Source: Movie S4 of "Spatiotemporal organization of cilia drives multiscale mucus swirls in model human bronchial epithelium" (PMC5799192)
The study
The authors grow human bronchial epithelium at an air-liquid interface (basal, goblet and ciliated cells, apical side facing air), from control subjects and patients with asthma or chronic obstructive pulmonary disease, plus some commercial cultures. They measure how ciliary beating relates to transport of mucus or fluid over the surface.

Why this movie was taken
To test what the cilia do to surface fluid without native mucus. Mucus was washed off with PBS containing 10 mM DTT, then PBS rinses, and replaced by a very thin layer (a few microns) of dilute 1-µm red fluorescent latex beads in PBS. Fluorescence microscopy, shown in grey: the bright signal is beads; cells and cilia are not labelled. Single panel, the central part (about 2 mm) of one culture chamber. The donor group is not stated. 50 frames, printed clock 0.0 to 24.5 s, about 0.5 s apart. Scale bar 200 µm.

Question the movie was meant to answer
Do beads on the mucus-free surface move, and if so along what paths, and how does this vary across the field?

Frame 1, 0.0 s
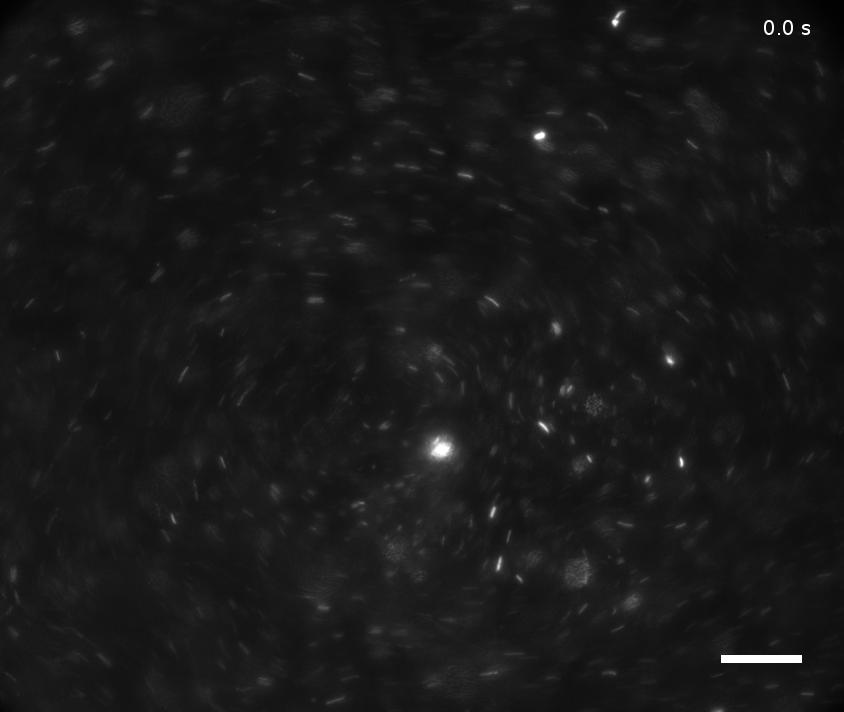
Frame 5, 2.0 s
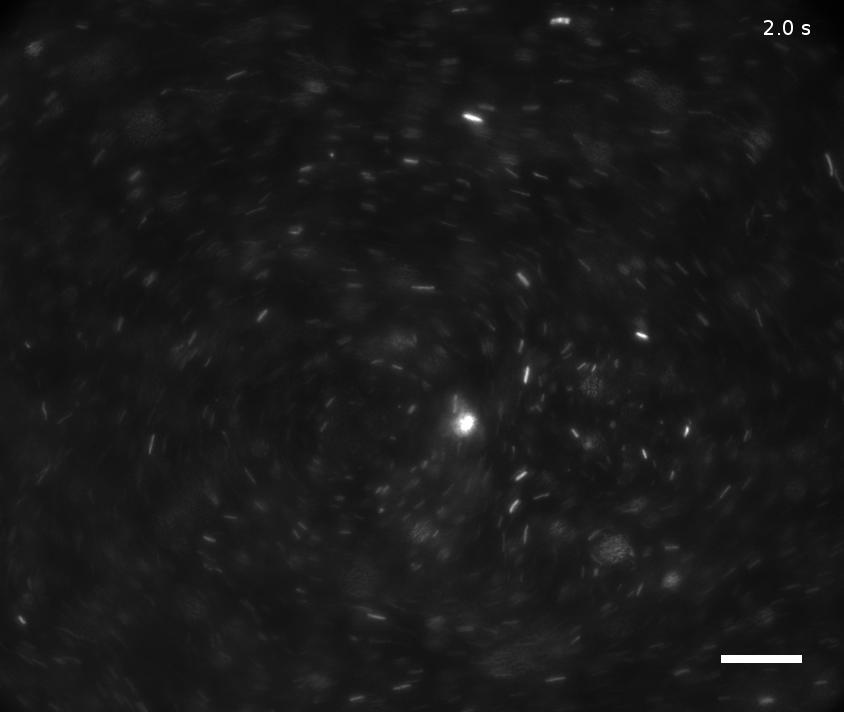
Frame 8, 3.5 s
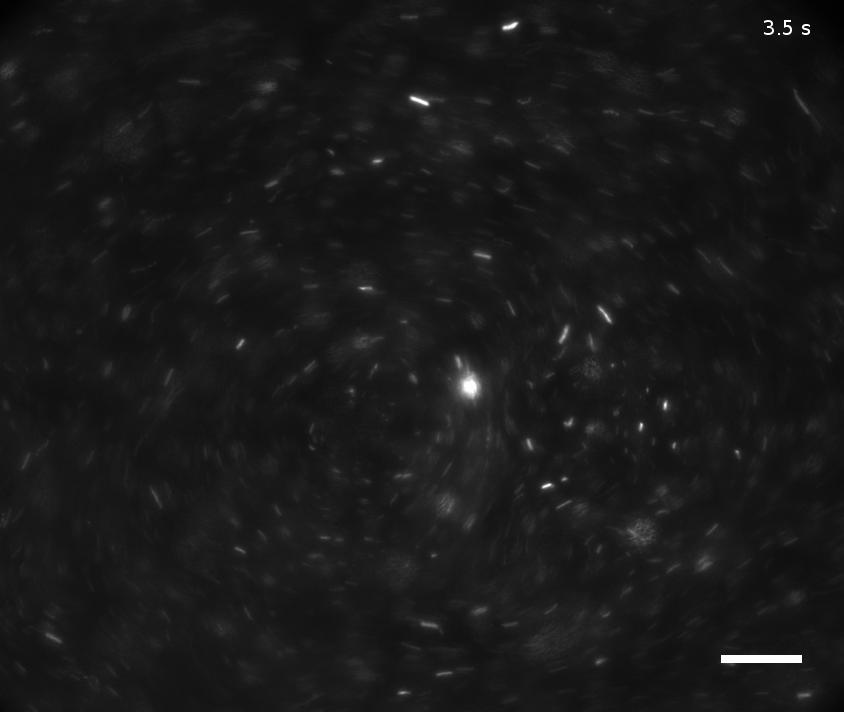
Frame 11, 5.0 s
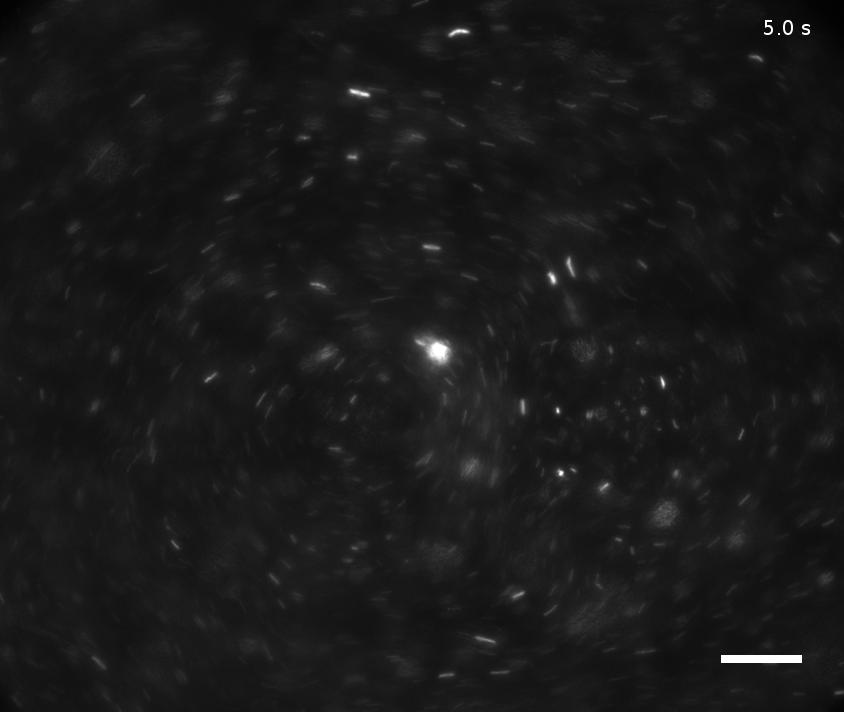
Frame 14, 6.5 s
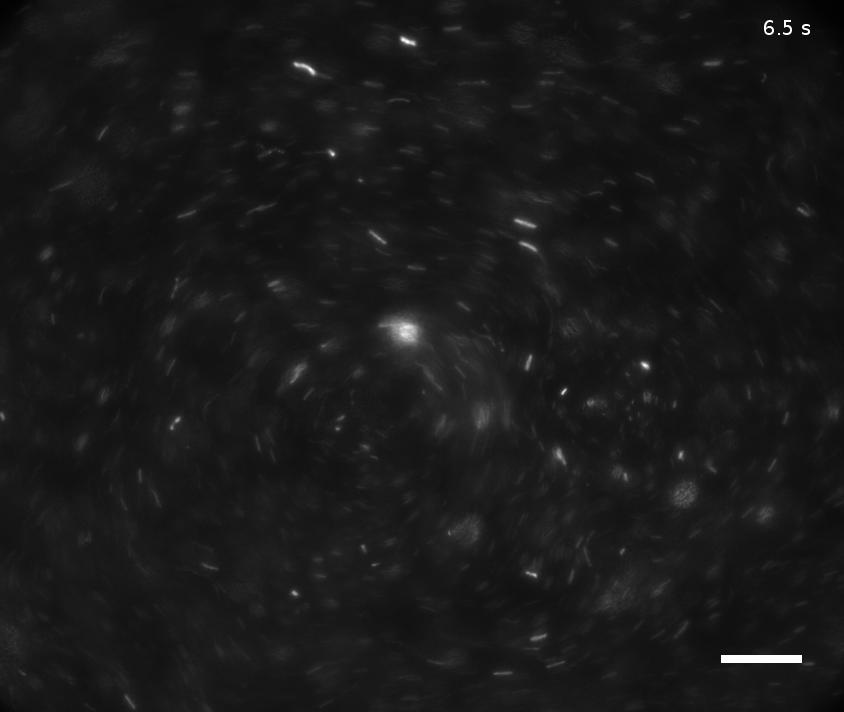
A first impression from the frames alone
One millimetre-scale vortex persists over a washed epithelium, so the order is probably written in the ciliary array. Seen: beads circulate counterclockwise around one centre from 0 to 24.5 s, filling most of the roughly 2-mm field, in a watery film without the mucus gel. Established: viscosity stops an unpowered film a few microns thick almost at once. Inference: stroke directions must turn coherently around a point over very many cell diameters, and this order outlasts removal of the gel that may have created it. The vortex centre would then be a point defect in the polar field of cilia. The movie does not show cilia, so the match between stroke direction and flow is not demonstrated.

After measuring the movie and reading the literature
Bead whirlpool persists on washed airway cells
In one culture whose mucus had been washed off, beads in watery fluid circled a single centre across the roughly 2-mm field for all 24.5 s, which the source paper already reports and attributes to circularly arranged beating cilia.

Three tests that would settle the cause cannot be run here: beat direction under this swirl, cilia arrest, and tracking days after washing. What follows is one washed culture.

Airway cilia sweep fluid along their stroke. When mucus on a cultured epithelium turns as a disc, the circular order could lie in the gel or in the cells beneath. Here the mucus was washed away and beads in a watery film report what the surface alone does.

The observation holds. Of 800 usable windows, 799 move counter-clockwise, with a tangential cosine of 0.952; scrambling frame order removes it. The flow has one turning point, and all seven 3.5-s blocks agree, at 54-59 um/s. One detail is wrong: the centre lies slightly below mid-height.

The interpretation is partly supported. Film this thin cannot coast, so something drives it continuously. Winding and slow places stay put while beads pass, as expected if the drive is fixed in the epithelium. Cilia are not seen here, but the source maps circular beat order in other swirls and reports immobile beads where ciliated cells are lacking. How long order lasts without gel is open. PMC7242329 found coordination lost within three days of washing, though mature, regularly washed cultures kept stable directions.

The vortex is not new. This movie is plotted as Figure 3A, mucus from the same sample as Figure 3C, and the text says organised ciliary beating generates such swirls.

One feature I did not find in the paper is the bead speed profile. Speed climbs within about 250 um of the centre and is then nearly level to 1100 um; beyond 100 um the slope is 0.11-0.16, in sharp and blurred features alike and with or without the slow patch. The same frames rotated rigidly by computer return 1.04, so the estimator would have seen rigid rotation. The three mucus swirls in S3 and S5 give 0.85-0.89. Stiff gel may thus average an uneven drive into a disc. Several results limit this. The core is steeper, 0.38-0.50 up to 340 um, and S3 reaches no further, so the wide contrast is one movie against one. Sharp features moved more slowly than blurred ones at 10 of 11 sites, so speed varies with depth and is not a force map. There is no matched field before washing.

A decisive test would follow mucus, beads and beat direction in one field through washing, then arrest the cilia. The finding itself is real, ordinary for this system and already published with this movie.

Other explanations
1) Leftover inertia: <1%; decay in under 1 ms at 40 um or less (physics) against steady speed for 24.5 s. 2) Evaporation, heating or meniscus flow: about 3%; would not be expected to give steady handed flow with fixed local bends, but no cilia-arrest control excludes it. 3) A residual mucus raft turning as one body: about 5%; the whole field does not turn rigidly (slope 0.11-0.16 against 1.04 for the rigid control), but the steeper core within 250 um leaves a small raft or patches possible. 4) A few ordered patches pumping a wider film: 5-10%, as a modifier; speed is nearly level outside 250 um, but sharp features are slower than blurred ones (10 of 11 sites), so flow varies with depth and bead speed is not a direct map of local force. 5) Stage drift or field rotation: excluded, angular speed falls from 0.31 to 0.06 rad/s with radius.

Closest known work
PMC5799192 (source, opened): same movie and conclusion; nothing is left new in the vortex itself. PMC7242329 (opened, read in part), nearest other paper: same system and overlapping authors; mucus flow realigns beats by up to 35-40 degrees in 24 h, washing loses coordination within three days, but mature regularly washed cultures stay stable; 10-40 um liquid remains after its washing. It follows cilia, not a large bead swirl soon after washing. PMC4975472 (opened, passages): mucus hurricanes, speed about linear with radius; not washed. Matsui 1998 (PMC509095) could not be opened; cited by the source for whole-chamber mucus rotation. What may be left is only the bead speed profile.

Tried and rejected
Scrambled-frame null gave no swirl. Second defect: none found. Rigid rotation of the whole film: rejected, with a rigid control recovered at 1.04. Slow patch as the cause of the level profile: rejected, slope unchanged without it. Mixed bead depth as the cause: slope is the same in sharp and blurred bands, 0.14 and 0.11, though speeds differ. Reversal on washing: dropped, S5 could not be matched to Fig 3C by eye, even flipped. First S4 profile kept only 50 of 806 windows and was discarded. A check returned nothing. Film depth: not measurable; clumps confuse blur.

